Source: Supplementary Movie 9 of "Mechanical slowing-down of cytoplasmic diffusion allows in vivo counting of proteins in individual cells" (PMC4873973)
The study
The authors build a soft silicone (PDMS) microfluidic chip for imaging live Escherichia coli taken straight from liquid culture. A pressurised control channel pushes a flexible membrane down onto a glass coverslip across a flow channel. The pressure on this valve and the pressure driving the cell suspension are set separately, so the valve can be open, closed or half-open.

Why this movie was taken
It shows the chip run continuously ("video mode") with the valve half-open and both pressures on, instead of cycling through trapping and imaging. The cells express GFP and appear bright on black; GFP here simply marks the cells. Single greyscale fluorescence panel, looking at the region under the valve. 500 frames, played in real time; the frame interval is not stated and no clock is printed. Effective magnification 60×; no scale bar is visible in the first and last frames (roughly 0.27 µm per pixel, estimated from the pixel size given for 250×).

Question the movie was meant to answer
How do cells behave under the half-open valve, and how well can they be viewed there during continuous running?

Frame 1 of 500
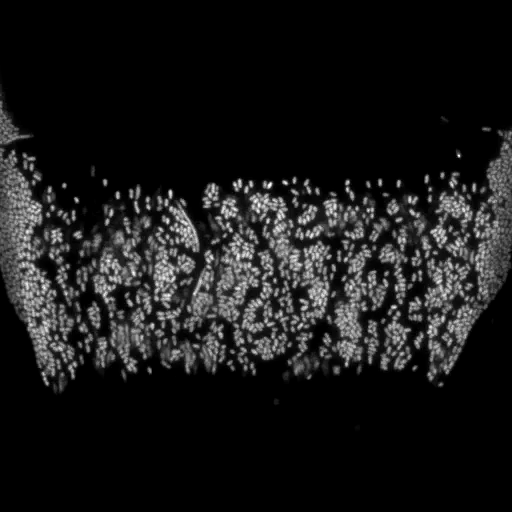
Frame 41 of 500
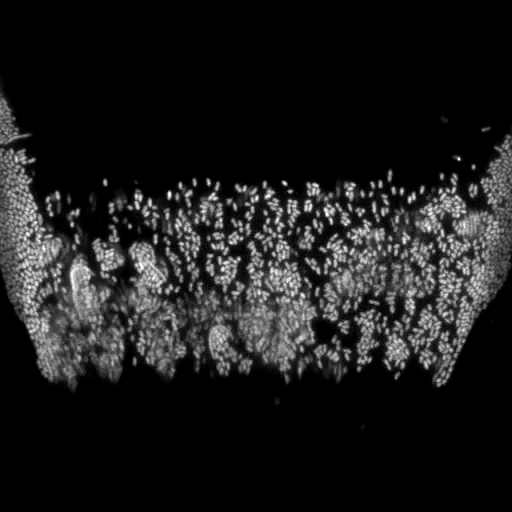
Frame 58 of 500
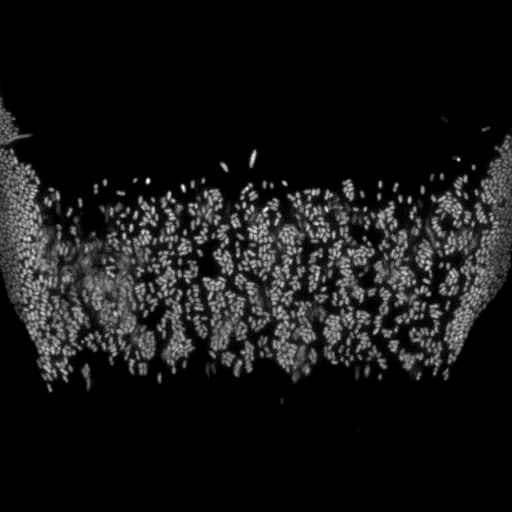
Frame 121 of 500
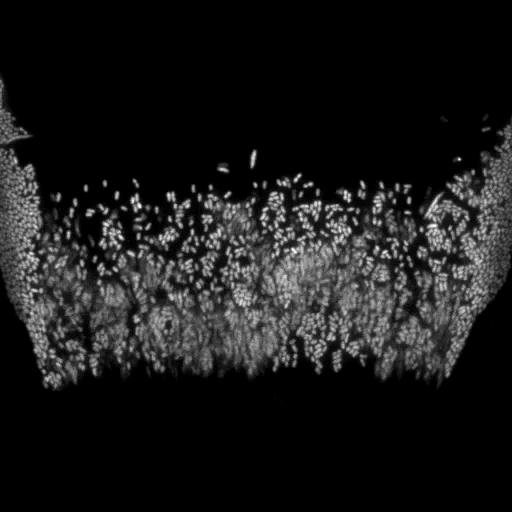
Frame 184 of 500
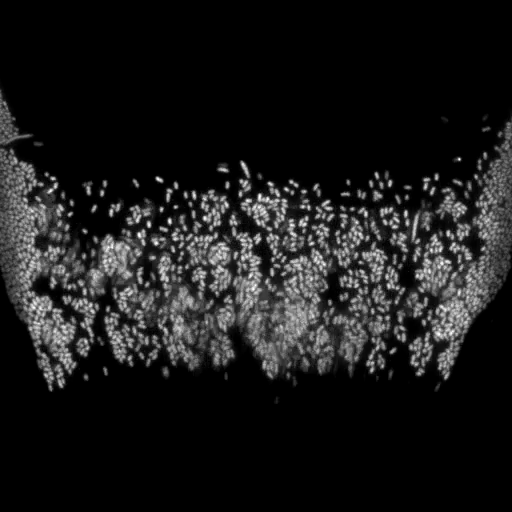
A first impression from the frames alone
Crowded rods pass through the gap in one-frame local slips separated by jamming, not as steady flow. Seen: sharp rafts and lanes coexist with flow-aligned smears. Smears usually clear within a frame and recur elsewhere (15, 29, 121, 172, 257, 286, 345, 457, 485). Coverage stays roughly constant, and broad events (121, 345) leave many inlet rods sharp. Established: driven particles in constrictions can jam intermittently. Inference: a bacterial monolayer squeezed between a soft roof and glass behaves like a stick-slip yielding material in which each raft has its own friction threshold. The background only calls the valve 'half-open'. The layer could serve as a model for dense passive rods under confinement, and it limits use of video mode for tracking.

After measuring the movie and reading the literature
Squeezed bacteria alternate between creeping and patchy slips
In this movie, bacteria squeezed between a soft roof and glass do not flow smoothly: small patches creep or nearly stop and then are swept on, with movement tending to reappear further downstream in the next frame; what holds and releases them was not tested.

The movie shows E. coli pushed by fluid between a soft silicone roof and glass. The first reader saw brief local slips separated by jamming. The intermittency is real; jamming as its cause is untested, and the data lean slightly against it. No pressure, gap height or frame interval was available, and no control varied them.

Some patches are sharp and in place from one frame to the next while others are smeared or replaced. Calibrated against artificial shifts, about one mid-layer site in eight moves less than 2-3 pixels per frame and about half move at least about 4. Still sites are not just stuck cells: none remain matched after 40 frames. A still site is mobile in the next interval 42% of the time. Side walls stay fixed. Smears mostly clear within a frame, and the broad events at 121 and 345 leave inlet cells sharp. Uniform smooth flow blurred by exposure cannot give this.

Three measurements qualify the first reading. Movement recurs downstream: in 4 of 4 quarters and 5 of 5 width sectors, mobility best predicts mobility 40-96 pixels downstream in the next frame. The correlation is small, about 0.2, and density shows a similar pattern, so arriving slugs may account for much of it. After a fast tracked step the next is more often fast (31%) than slow (16%; 75 steps), against slip followed by immediate arrest. And trackable patches mostly creep at about one pixel per frame; only 4 of 4000 seeds gave a clean stop-go-stop, though most seeds were lost at once.

Whole-valve pulses are unlikely to drive most events, since only 14 of 499 pairs are mobile across the full width. But mean mobility fluctuates more than shuffled data and is weakly anticorrelated two frames later, so shared forcing is not excluded. Denser patches move slightly more, not less; that measure is partly biased, but is opposite to crowding-induced jamming. Roof lifting is possible and untested.

Supplementary Movie 1 shows the mixture in 3 of 3 half-open phases, and it stops on closing. Propagation was not tested there. Fission yeast look similar by eye only.

The paper says cells 'start slipping through' once the seal breaks, and Fig. 4a shows blur ascribed to constant movement. I found no report of bursts. Stick-slip of pressure-driven soft particles near yielding is known, so this is a new setting for known behaviour, mainly of practical interest: cells in video mode are alternately readable and smeared.

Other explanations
1. Exposure artefact of uniform smooth flow: cannot give still patches beside replaced ones. About 5% as full account. Camera is an iXon3 897 EMCCD, a frame-transfer type (established), so rolling shutter is unlikely.
2. Fixed fast and slow lanes: single-site memory is near zero (0.04 at lag 1). About 5% as main cause; does explain stuck inlet cells.
3. Pressure or membrane pulses: for, excess frame-mean variance, the -0.167 two-frame anticorrelation and a largest spectral peak of 7.0 at 0.29 cycles/frame against about 6.1 expected from white noise, not convincing alone. Against, 14 of 499 full-width events. About 20% as a contributor; not excluded.
4. Local roof lifting by dense slugs: for, density/mobility sign; against, that link is weak and biased, smear/density 0.84 is partly built in, gap not recorded. About 35%, can coexist with the best account.
5. Advection of dense slugs imitating a travelling burst: density itself correlates downstream (r 0.17 at 48 px, lag 1), and L depends on density, so part or all of the propagation may be slugs arriving. A velocity-field test that would separate these was not possible because fast cells cannot be matched. About 50%.
6. Swimming: tracked steps lie along imposed flow and motion stops on closing. About 2%.

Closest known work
Nearest opened: PMC10413676 (passages). Simulated pressure-driven deformable droplets show stick-slip between plug motion and near-jammed spells close to yielding; it cites Isa et al. 2009 on velocity oscillations in microfluidic colloid flow (not opened). Same: irregular stop-go of driven soft particles. Differs: simulated droplets between fixed walls. Left as new: the setting (E. coli under a half-open elastic valve) and the downstream recurrence of movement.
PMC5431914 (passages): says soft particulate flows are intermittent near jamming; theory, not bacteria.
PMC9803713 (passages): discontinuous clogs of rigid particles in tapered channels; clogs build up, no creep and burst.
PMC4980593 (abstract only): E. coli delays particle jamming at bottlenecks.
PMC9262925 (abstract only): burst sizes and clog durations of active particles.
PMC4873973: source, opened.
None of nine searches returned a report of E. coli bursts under a half-open valve.

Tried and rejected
Duplicate frames: none. Pulse rhythm: largest peak 7.0 against about 6.1 expected, and -0.167 at two frames; not convincing, not excluded. Waiting-time law: rejected, 73% of seeds were lost at the first step. Smear anisotropy: only slightly stronger with smear (-0.33 to -0.43), weak support for along-flow blur. Density/smear 0.84: not used, contrast index contains intensity. Jamming by crowding: sign opposite but biased measure. Speeds in um/s: frame interval not given.

